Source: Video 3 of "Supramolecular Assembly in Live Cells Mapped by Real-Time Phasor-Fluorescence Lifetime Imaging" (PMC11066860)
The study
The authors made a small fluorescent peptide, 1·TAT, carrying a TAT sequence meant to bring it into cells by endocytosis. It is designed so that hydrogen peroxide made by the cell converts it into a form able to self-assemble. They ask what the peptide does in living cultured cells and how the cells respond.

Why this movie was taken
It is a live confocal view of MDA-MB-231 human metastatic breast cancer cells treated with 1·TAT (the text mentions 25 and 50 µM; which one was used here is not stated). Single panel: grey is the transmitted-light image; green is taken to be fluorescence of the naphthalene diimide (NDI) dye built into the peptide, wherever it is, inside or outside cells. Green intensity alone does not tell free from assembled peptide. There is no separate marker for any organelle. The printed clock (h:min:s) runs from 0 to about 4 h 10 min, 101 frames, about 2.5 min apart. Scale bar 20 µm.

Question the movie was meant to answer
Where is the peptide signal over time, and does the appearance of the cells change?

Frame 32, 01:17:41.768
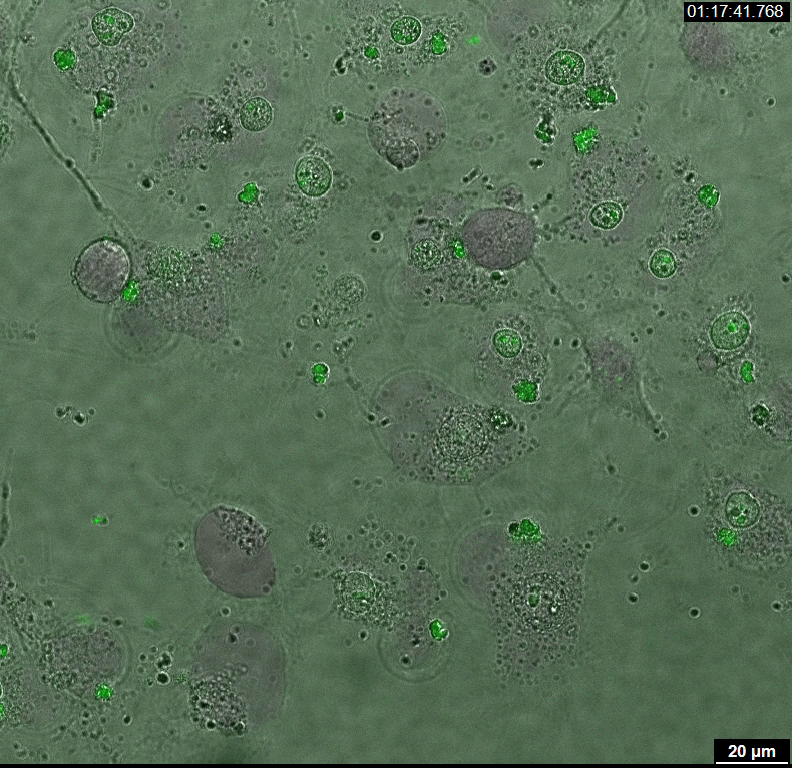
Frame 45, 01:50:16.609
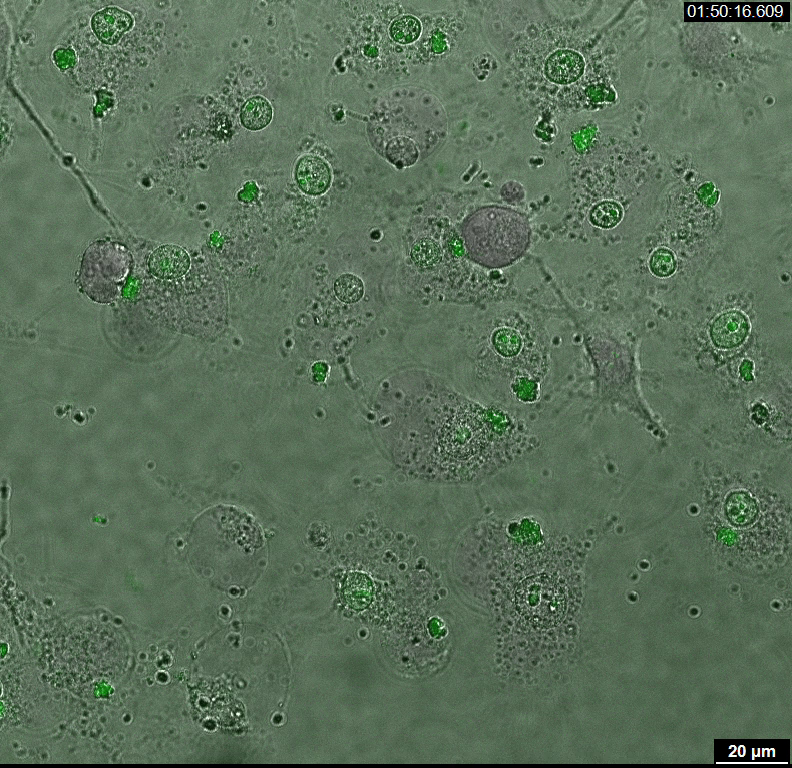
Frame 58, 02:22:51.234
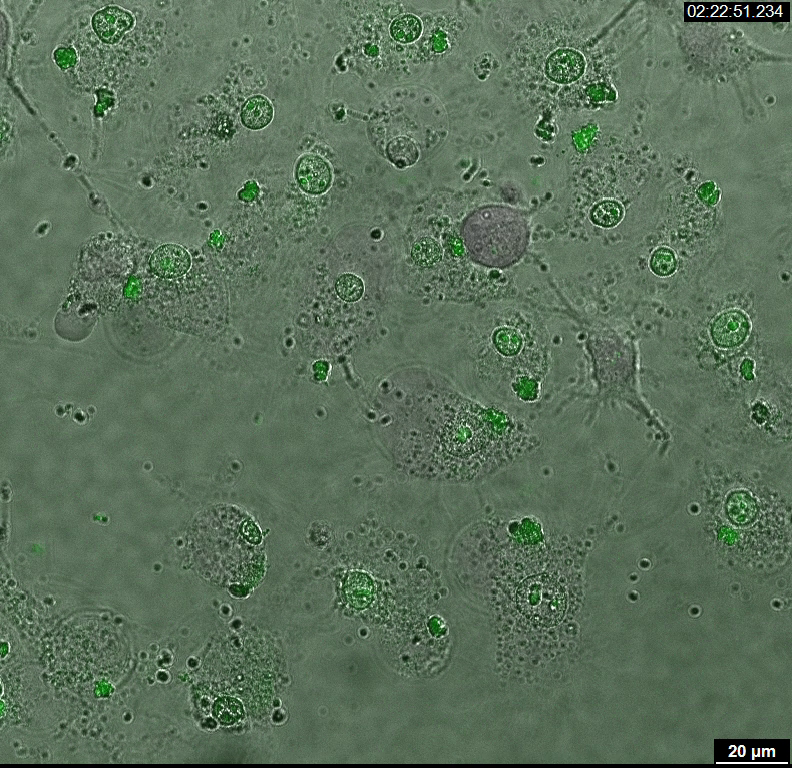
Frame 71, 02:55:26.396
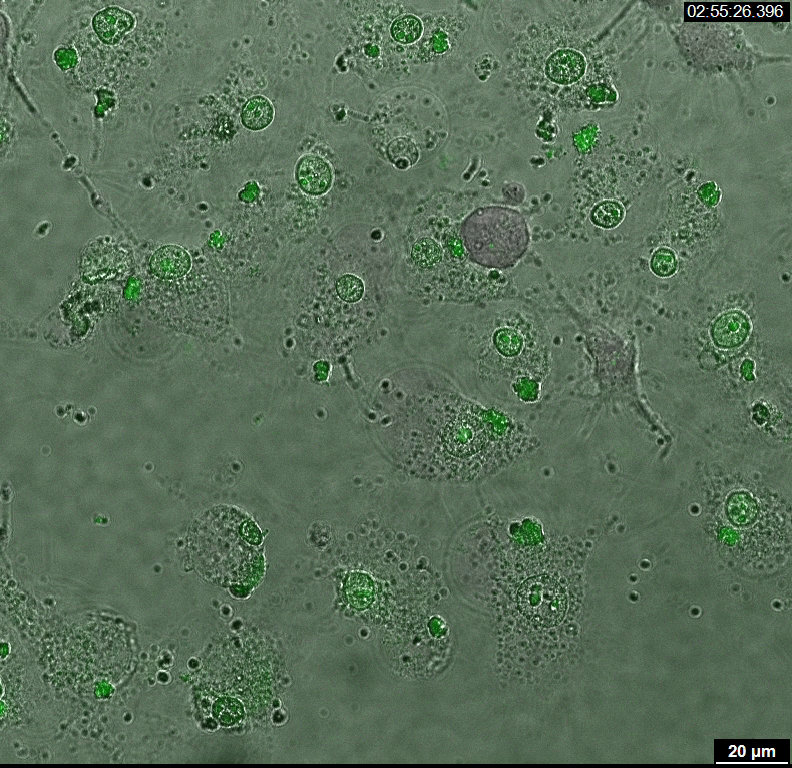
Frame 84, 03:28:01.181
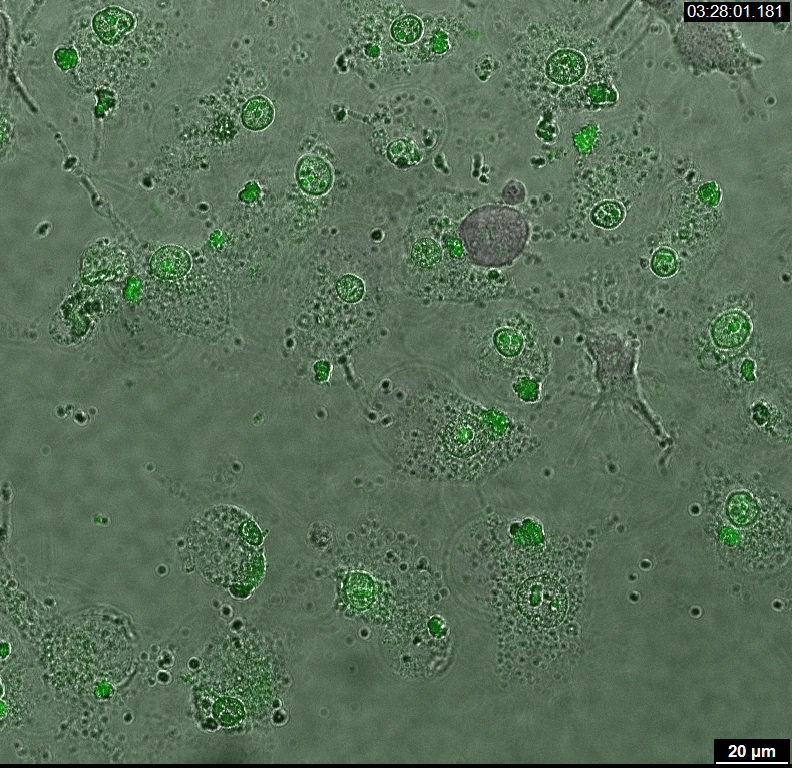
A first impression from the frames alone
Death in two separate steps: a quiet leak, then a delayed internal breakdown that scatters granules and labels the nucleus. Seen: the vacuolated cell fills from about 1 h 10 min but remains a clear ghost until about 2 h. Its neighbour fills from about 1 h 35 min and changes by about 2 h 05 to 2 h 13 min. The upper cell refills by about 2 h 23 min and its nucleus changes from about 3 h 23 min. In each, granules spread into a clear compartment and the nucleus gains NDI signal, though in the upper cell the granules finish spreading only after the nucleus labels. Free peptide was already around the nucleus, so access to the cytoplasm did not suffice. Inference: an internal barrier such as the nuclear envelope, a cytoplasmic gel or residual cytoskeleton fails later, perhaps through proteolysis. The recurrence in three cells suggests a stage of this death rather than an accident of one cell.

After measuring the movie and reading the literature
Dying cells fill first, nuclei light up later
In three of 19 nuclei measured, all in late-dying cancer cells, the area over the nucleus was already about as bright with peptide as the medium before the nucleus abruptly lit up, so the jump looks more like new binding than late entry, but its cause is untested.

The cause of the second event cannot be tested here: there is no independent DNA dye, lamin or membrane marker, size series, inhibitor or untreated movie. What can be measured is timing.

Three late-dying cells do show two events. The vacuolated lower-left cell fills with peptide in frames 30-41 until it matches the medium (24.6 against 23.5), stays a smooth ghost, and its nucleus jumps from 23 to 36 in frames 48-50. The neighbour fills by frame 46 and its nucleus jumps in frames 50-53; the upper cell's jumps in frames 81-84. A surviving cell and four dead nuclei are steady at those frames.

The first reader's barrier idea is weakened. In 3 of 3 jumping cells the signal over the nucleus was already 0.89-1.17 of the medium, and it then rose to 1.7-2.0 times the medium, which needs binding. Confocal depth could blend cytoplasm into the nuclear disk, and a barrier to larger peptide complexes remains possible. Scattering of granules is not supported: new texture clearly starts at the rim in one cell, is near-simultaneous in the second, and comes 25-40 min after nuclear labelling in the third.

The filled compartment also loses green in all three, to 0.74-0.82 of the medium, before or at the jump in two and after it in one. Dye consumption, quenching or resealing could each do this.

Several measurements speak against a general two-step death. Only 3 of 19 nuclei jump; 16 label gradually. Nuclear texture already rises during the leak in the three that jump. Of six nuclei dark enough at the start to time both events, five take 11-62 frames from filling to labelling; the neighbour takes 1 or about 6, depending on the reference. So delay is common, whereas a sharp step is confined to the late cells. One other independent field shows filling and dimming by eye only.

The best account, about 45% likely, is a leak followed by collapse or coagulation that exposes binding sites. Gradual threshold binding and a late barrier are each about 20%.

The paper's opened figures give only static stages: ballooned annexin-positive, DAPI-negative cells beside DAPI-positive ones (S65). Figs. 1-3 and S46-S53 were not opened as images. The nearest paper opened, PMC8720079, shows dextran entry before nuclear dye staining in secondary necrosis. What remains new is a single-cell time course with a cytoplasmic dip, in three cells: a modest new case of a known kind.

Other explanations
1. Nuclear-envelope or gel barrier fails late (first reader). For: sharp jump after filling in 3 cells; late entry to a larger peptide complex would fit. Against: nuclear area already near the medium in 3 of 3, and in-focus early nuclei fill with their cytoplasm. 20%.
2. Threshold binding or assembly on nucleic acid without structural collapse. For: 16 of 19 nuclei label gradually; nuclear texture rises gradually; the dip could be dye consumed or quenched. Against: abrupt contrast change in three cells. 20%.
3. Proteolysis (caspase, calpain). For: delays of tens of minutes. Against: nothing in the movie reports it. 10%.
4. Reseal then second membrane failure. For: C fills, empties, refills (1 of 3); new grey blebs exclude peptide in one cell. Against: binding or quenching also lowers signal. It is one form of the best explanation, so not given a separate share.
5. Focus, drift or display artefact. Against: untouched neighbours steady. 5%.

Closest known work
PMC8720079 (opened, passages): in apoptosis-driven secondary necrosis 10 kDa dextran can enter before SYTOX Blue stains the nucleus. Same: leak first, nuclear stain later. Differs: two probes, flow cytometry of populations, gasdermin E. Left as new: a single-cell time course with one peptide dye, in three cells, with a cytoplasmic dip around the jump.
PMC11066860 (source, opened): static stages only.
Not opened, leads only: PMC10657445 (NINJ1), PMC5596576 (melittin lysis). Searches in checks returned no title or opening describing this sequence.

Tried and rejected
Automatic segmentation of final green objects mixed nuclei with external clumps; replaced by hand-placed disks. The 0.85 fill threshold is unreliable for 13 nuclei already partly green at frame 1, so only six were timed. With the common bath, B crosses the fill threshold only at its jump; local bath puts it near frame 46. Granule scattering: not supported by the onset map, which itself is patchy in C and near-simultaneous in A. Focus, drift and display change rejected. Earlier wording that rim-first graining holds in both A and B was too strong and is narrowed to B. Dips in movie 007 were not quantified.

